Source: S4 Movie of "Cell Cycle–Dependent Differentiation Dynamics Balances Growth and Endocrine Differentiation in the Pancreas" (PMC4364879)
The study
The authors culture dorsal pancreatic buds from E12.5 mouse embryos, film them in 3-D and follow single cells, to ask how individual progenitors balance expansion of their pool with production of endocrine progenitors.

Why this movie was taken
It is one of the example tracks from explants of Pdx1tTA/+; tetO-H2B-GFP embryos, cultured for 24 h before imaging. White/grey is nuclear H2B-GFP in cells of the pancreatic epithelium. Single panel, 3-D maximum intensity projection from a confocal microscope, one time point every 6 min; the printed clock (h:min:s) runs from 15:00 to 24:06. Scale bar 20 µm. Coloured spots are tracking marks added in software, not a fluorescent signal (the caption calls a spot red; they look cyan in the frames supplied). After filming, explants were fixed and stained for SOX9 (progenitors) and NEUROG3 (endocrine progenitors), and stained cells were matched to the last frame and tracked. Fate is not visible in the movie itself.

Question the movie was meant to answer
What does the marked cell do over these hours, and how does its history relate to the fate identified by staining at the end?

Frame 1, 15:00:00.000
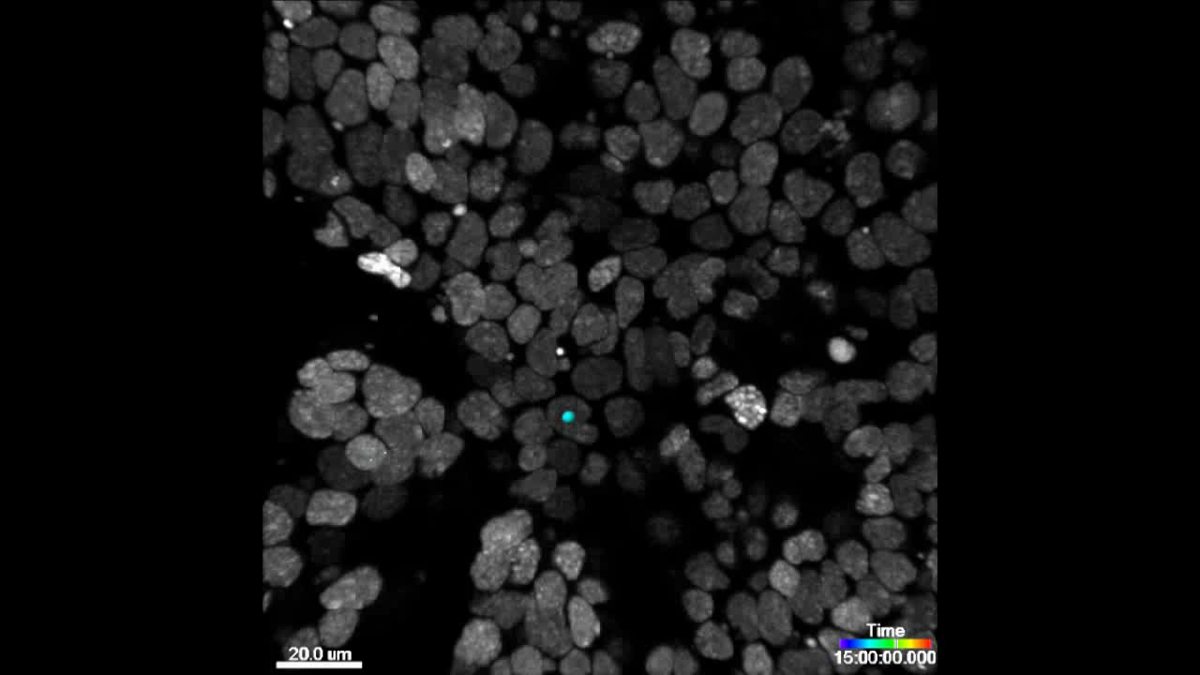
The embryonic pancreatic bud is a branching epithelium whose progenitors must both multiply and supply hormone-producing cells. SOX9-positive progenitors usually keep dividing. From other work, some raise NEUROG3, while Notch signalling between neighbours restrains the rest [PMC4730293], and cells with high NEUROG3 mostly leave the cell cycle, delaminate and become endocrine. By following one cell through any division to its stained fate, the experiment can ask whether daughters take the same path or different ones, and how long after division a fate appears.

Pdx1-driven tTA switches on H2B-GFP, so epithelial chromatin is labelled; the dark gaps may hold unlabelled mesenchyme, lumen, or epithelium that expresses little reporter or lies outside the imaged depth. The epithelial nuclei are packed into clusters and cords, and most are smooth, rounded and in interphase. The marked cell sits within one such cord, its nucleus rather large and dim with no condensed chromosomes, so it is not in mitosis. Its dimness more likely reflects variable transgene expression, dilution by earlier divisions or depth than fate, which H2B-GFP does not report. The few very bright, mottled nuclei may be strong expressers, dying cells or cells near mitosis, which one frame cannot separate; the smallest dense fragments are more probably apoptotic remnants. Whether the marked cell will divide is still open.

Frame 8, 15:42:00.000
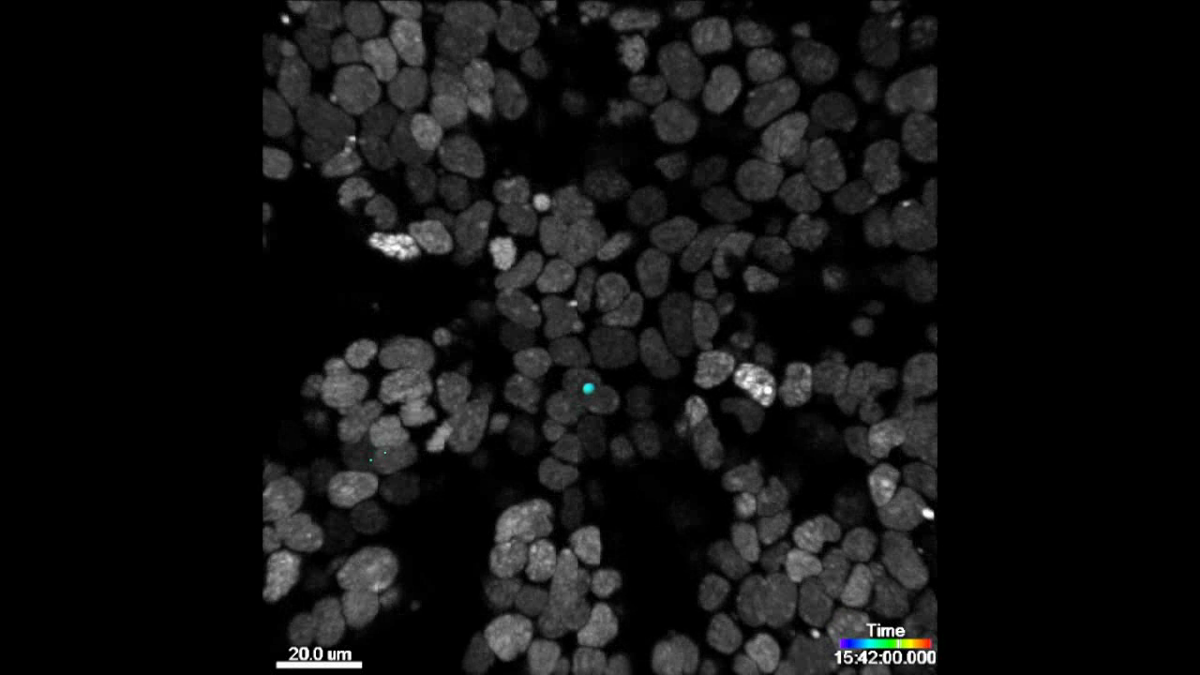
The progenitor pool is actively multiplying while the marked cell stays in interphase: its nucleus remains dim and smooth and shifts about 8 µm with its neighbours, so it probably drifted with the tissue rather than migrated. Meanwhile at least three other epithelial cells enter mitosis, one in the same cord, one in the neighbouring cluster and one farther off. The cord cell's chromosomes are distinct by 15:18 and the cluster cell's by 15:24, presumably as condensins compact them, and both form open rosettes at 15:30, as in prometaphase. By 15:42 the cluster cell has two compact bars about 9 µm apart, so it has probably entered anaphase within the last 6 min, after cohesin cleavage let the spindle pull the sister sets apart. The cord and farther cells have drawn into single dense masses, near metaphase or just beyond. Their close timing may be chance, since most surrounding nuclei remain in interphase.

The two brightest mottled nuclei stay intact for 42 min without dividing or fragmenting, so strong reporter expression now seems likelier than death for them. The compact round body farther off fades, which fits a dying remnant or movement out of the imaged volume.

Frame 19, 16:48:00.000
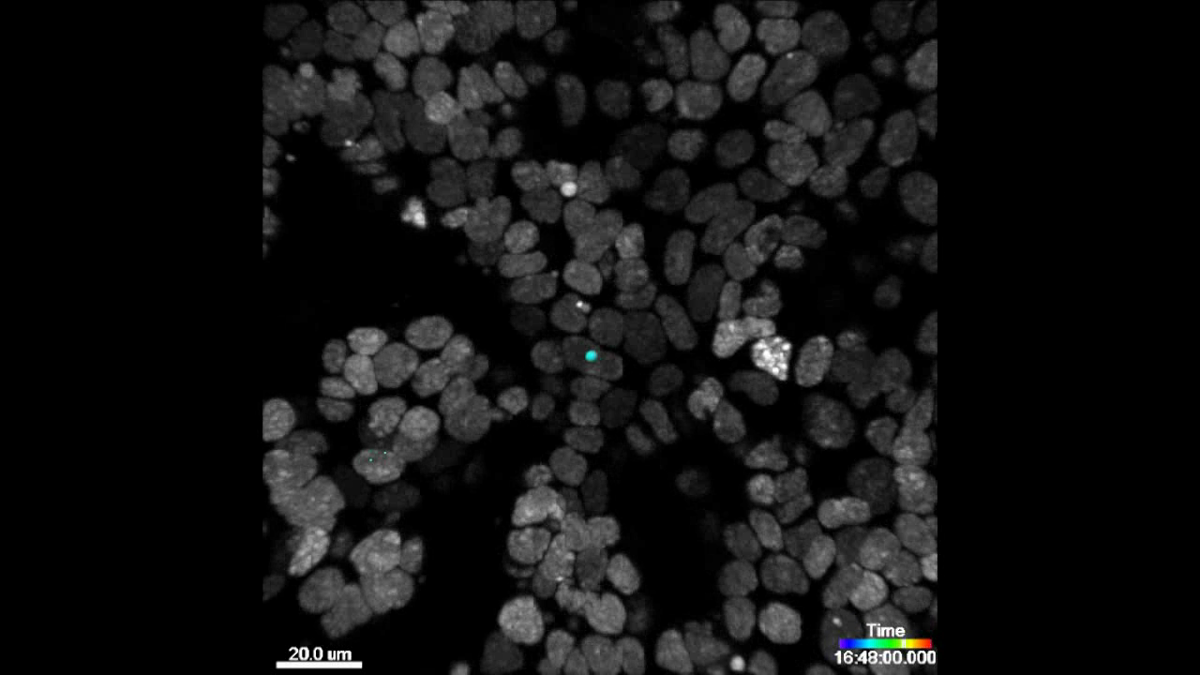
The progenitor pool is completing divisions while the marked cell remains in interphase, its nucleus dim, without visible condensed chromosomes. That nucleus shifts about 8 µm along the cord, but deformation of the surrounding epithelium could account for this as well as movement within the cell.

The first cluster division ends in two small smooth nuclei by 15:48, and the dense mass in the cord rounds into an interphase-like nucleus by 15:54, as chromosomes decondense. A second cell in the cluster follows: its chromosomes are clumped at 15:48, form a ragged plate at 15:54, an open ring at 16:00 and a bright two-lobed mass at 16:06, probably entering anaphase. By 16:24 the cluster's nuclei look smooth. In the far upper epithelium, a rosette is present at 16:18 and still clumped at 16:24; by 16:30 it has become two parallel sets about 9 µm apart, so anaphase began within that 6 min step.

Cells may also be lost. In the epithelium above the brighter mottled nucleus, a nucleus gives way to several bright globules at 16:12-16:24 that then dwindle, probably apoptotic fragments. The bright mottled nucleus bordering the large dark gap has shrunk and become lumpy, from early death or from turning or deforming; the other persists.

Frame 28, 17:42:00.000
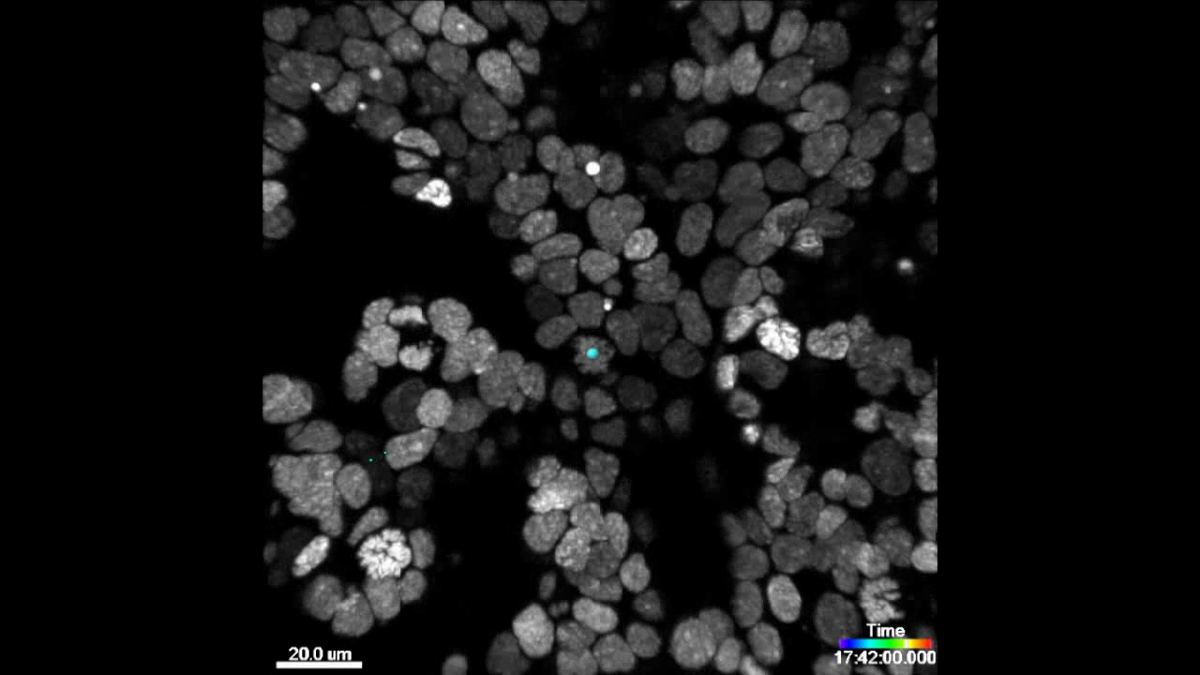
The marked cell has entered mitosis, so it was still cycling and had not yet left the cell cycle as an endocrine-committed cell normally would. Its nucleus is still dim and without distinct chromosomes at 17:36. By 17:42 it has become a radial rosette of condensed chromosomes, fitting prometaphase: the nuclear envelope has probably broken down, and spindle microtubules and chromokinesins are likely arranging the chromosomes with their arms outward. This does not settle the daughters' fates.

Other progenitors divide too. In the neighbouring cluster, one cell's chromosome plate at 17:36 has split into two facing sets by 17:42, so anaphase began within 6 min. Below that cluster, a nucleus coarsens from 17:24 into a chromosome rosette by 17:36, still unaligned at 17:42.

Two cells in the cluster probably die together. One nucleus is lumpy at 16:48; by 16:54 both show ring-like condensed chromatin, one breaks into rounded globules by 17:00 while the other keeps its ring, and by 17:06 little remains but faint pieces and one dense body. Neither passes through a plate or leaves sister nuclei, which favours apoptosis over a brief mitosis.

The lumpy nucleus by the large gap persists without fragmenting, so its death remains unproven.

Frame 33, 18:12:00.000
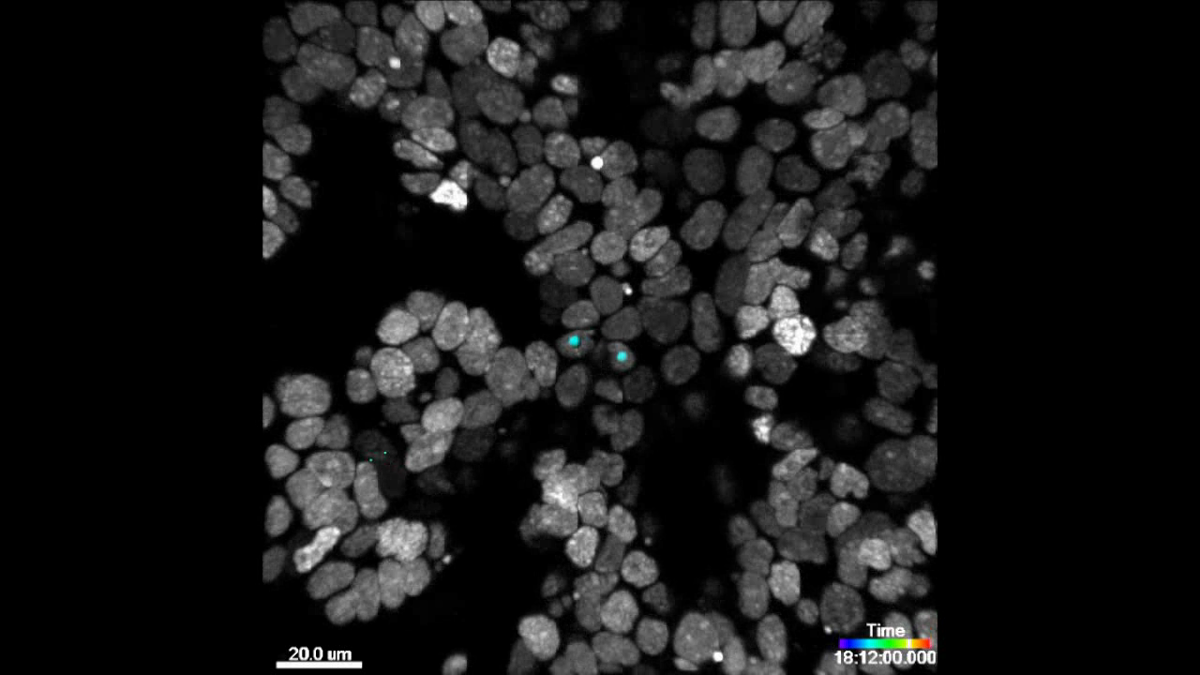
The marked progenitor has divided, so the comparison of sister fates can now begin. Its condensed chromosomes stay together through 17:54, and by 18:00 they form two sets about 9 µm apart. Anaphase therefore began within that 6 min step, probably once every kinetochore was attached and the APC/C had triggered cohesin cleavage. By 18:12 the sisters are about 12 µm apart, still in the same cord, with smoother, rounder nuclei that fit chromosome decondensation and nuclear envelope reformation. Cytokinesis cannot be seen with a chromatin label. Both sisters remain dim, as expected if labelled chromatin was shared out, and this says nothing about their fates.

Other progenitors are dividing on a similar schedule. The bright rosette below the cluster becomes two compact masses by 17:54, then expands into mottled chromatin. Inside the cluster, a dim nucleus clumps by 17:54 and forms two separate masses by 18:06. Division thus continues across the epithelium, whatever fates follow.

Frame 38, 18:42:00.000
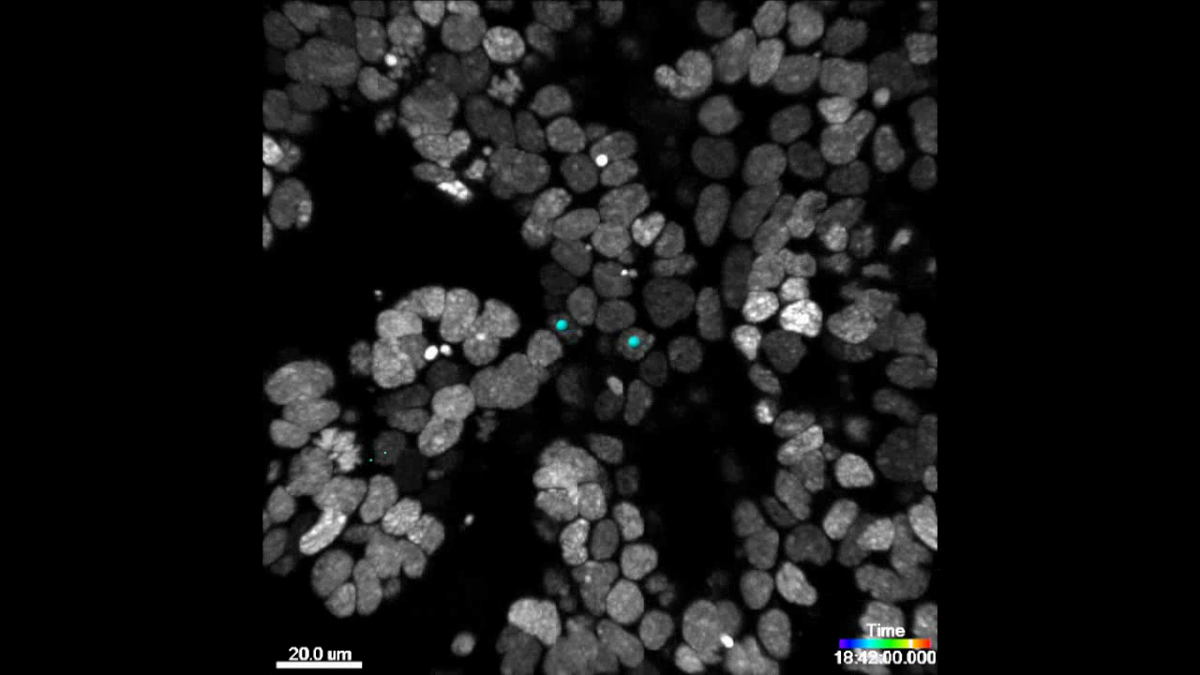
The marked cell's daughters are moving apart within the cord as early interphase cells. Their separation grows fairly steadily from about 12 to 17 µm, well after anaphase, so the spindle no longer explains it. Both also share a drift with nearby nuclei, but the added separation suggests rearrangement between cells or nuclei moving within elongating cell bodies; without a membrane label these cannot be told apart. Their chromatin stays dim and uncondensed, and distance alone does not reveal fate.

Proliferation continues around them. In the lower group of the neighbouring epithelium, a nucleus coarsens by 18:30 and becomes a rosette of distinct chromosomes at 18:36. It is still clumped at 18:42, fitting prometaphase. Clumped chromatin in the upper epithelium at 18:42 probably marks another mitosis.

Cell loss may accompany this growth. Near the neighbouring cluster's upper edge, a bright streak of chromatin at 18:30 becomes very bright irregular masses at 18:36, and two smooth bodies only 2–3 µm across lie close by at 18:42. These are more like apoptotic chromatin than re-forming daughter nuclei, though an unusual division remains possible.

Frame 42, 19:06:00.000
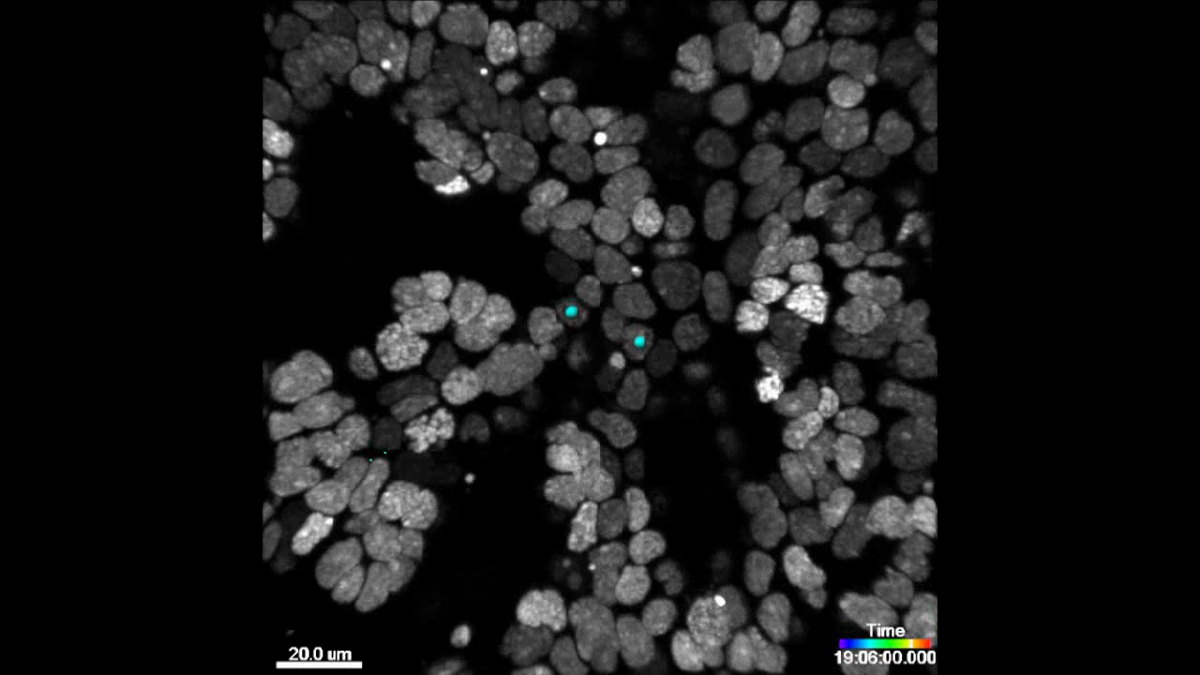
The marked progenitor's daughters have stopped moving apart. After widening to about 17 µm, their separation stays near 17-18 µm while both nuclei remain dim and uncondensed, so they are settling into interphase within the cord. A dim nucleus now lies between them, beside one sister, so neighbouring cells probably help hold them apart; without a membrane label, their cell contacts remain unknown. Neither daughter's fate can yet be read.

The pool keeps cycling around them. The lower rosette, still clumped at 18:42, has split by 18:48 into two dense sets about 10 µm apart, one seen broadside and one nearly edge-on, so alignment and anaphase took no more than 6 min. By 18:54 both have swollen into smooth sister nuclei as the chromatin decondenses. By 19:06 a nucleus nearby has resolved into coarse chromosome clumps, probably entering prometaphase, and another higher up is granular, perhaps in prophase.

The smooth bodies inside the upper cluster dwindle to one small body by 19:00, and none is distinct by 19:06. This strengthens apoptosis with clearance, probably by neighbours' engulfment, although movement out of the volume is possible.

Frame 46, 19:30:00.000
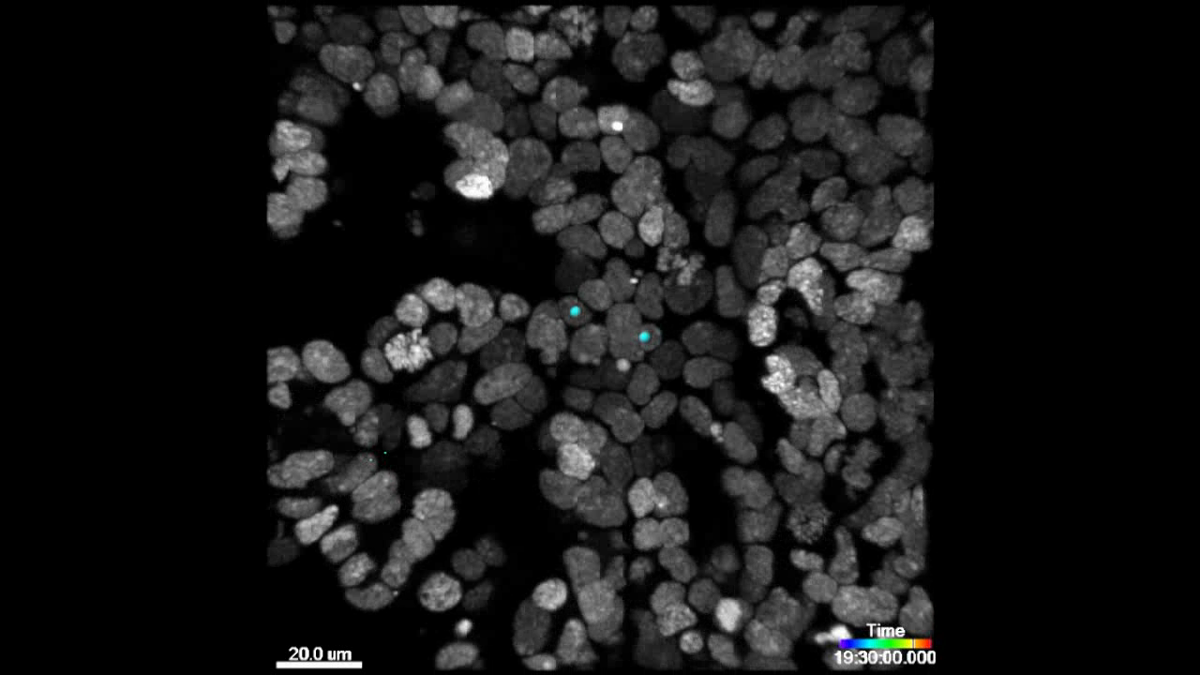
The progenitor pool keeps dividing while the marked cell's daughters hold their interphase state. Their separation stays near 17 µm and their chromatin stays dim and uncondensed, so nothing yet distinguishes their fates.

Beside the neighbouring cluster, the cell with clumped chromosomes congresses them into an irregular plate by 19:12. It separates them into two sets about 8 µm apart by 19:18, then 10-13 µm apart, so passage from prometaphase to anaphase took about 12 min. The granular nucleus above it was indeed in prophase: it resolves into distinct chromosomes by 19:12, yet remains a rosette at 19:30. Its spindle checkpoint may still be delaying anaphase while kinetochores attach.

At 19:30 many nuclei appear at once, including further mitotic figures such as a rosette above the right-hand daughter; this abrupt step reflects a changed imaging depth rather than growth. Several dark gaps beside the marked pair now contain labelled nuclei, so these gaps were epithelium outside the imaged volume, not mesenchyme or lumen, whereas the largest gap stays dark.

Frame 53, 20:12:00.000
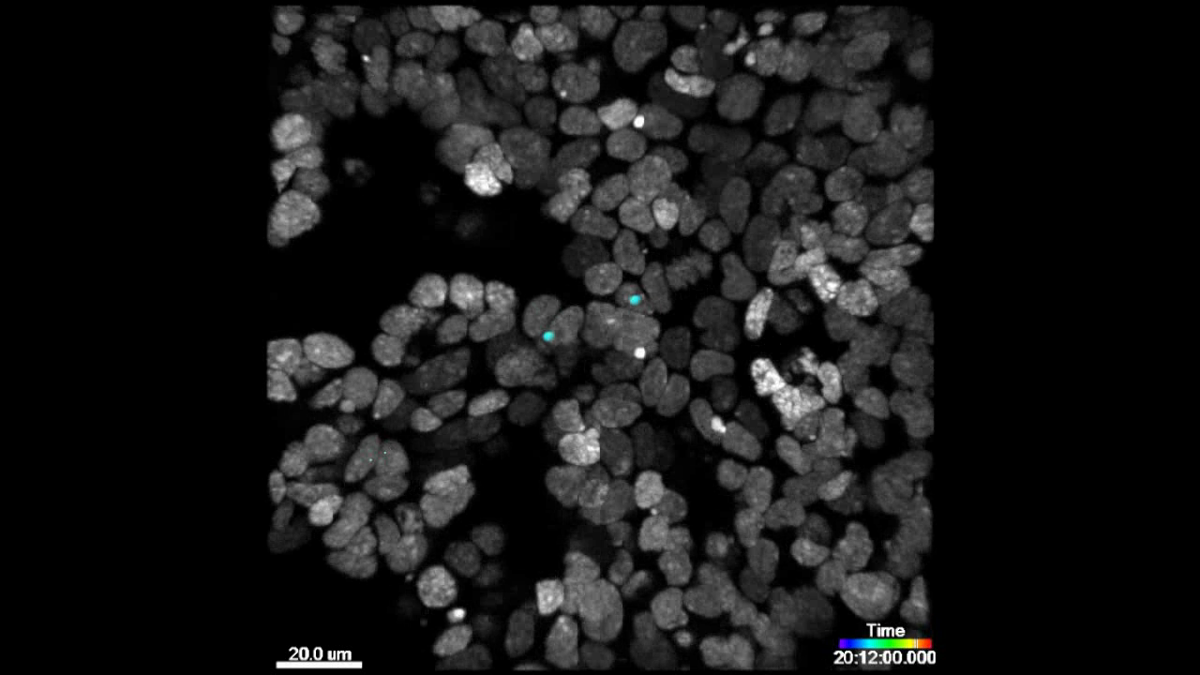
The marked cell's daughters have begun separating again and remain in interphase. They stay 16-18 µm apart until 19:48, step to about 22 µm by 20:00 and then hold, while the line joining them swings by roughly 40°. They are therefore shifting relative to each other, not just drifting together. Neighbour exchange or nuclear movement within their cell bodies could do this, and neither reveals fate. So the earlier plateau was only a pause.

The pair born near 19:18 below the neighbouring cluster behaves similarly: its nuclei expand, lengthen and spread from about 10 to 15 µm, with a dimmer nucleus between them. Sister spreading is therefore not peculiar to the marked pair.

Progenitors keep dividing. The lingering rosette compacts into a bar by 19:42 and broadens into mottled chromatin by 19:48, so any checkpoint delay was temporary. Above the right-hand daughter, a cell with a chromosome plate at 19:36 has two sets about 10 µm apart by 19:42. A further cell there shows a chromosome rosette at 20:00 and a ragged plate by 20:12, probably nearing metaphase.

Two tiny, very dense bodies persist between nuclei, probably apoptotic remnants not yet cleared.

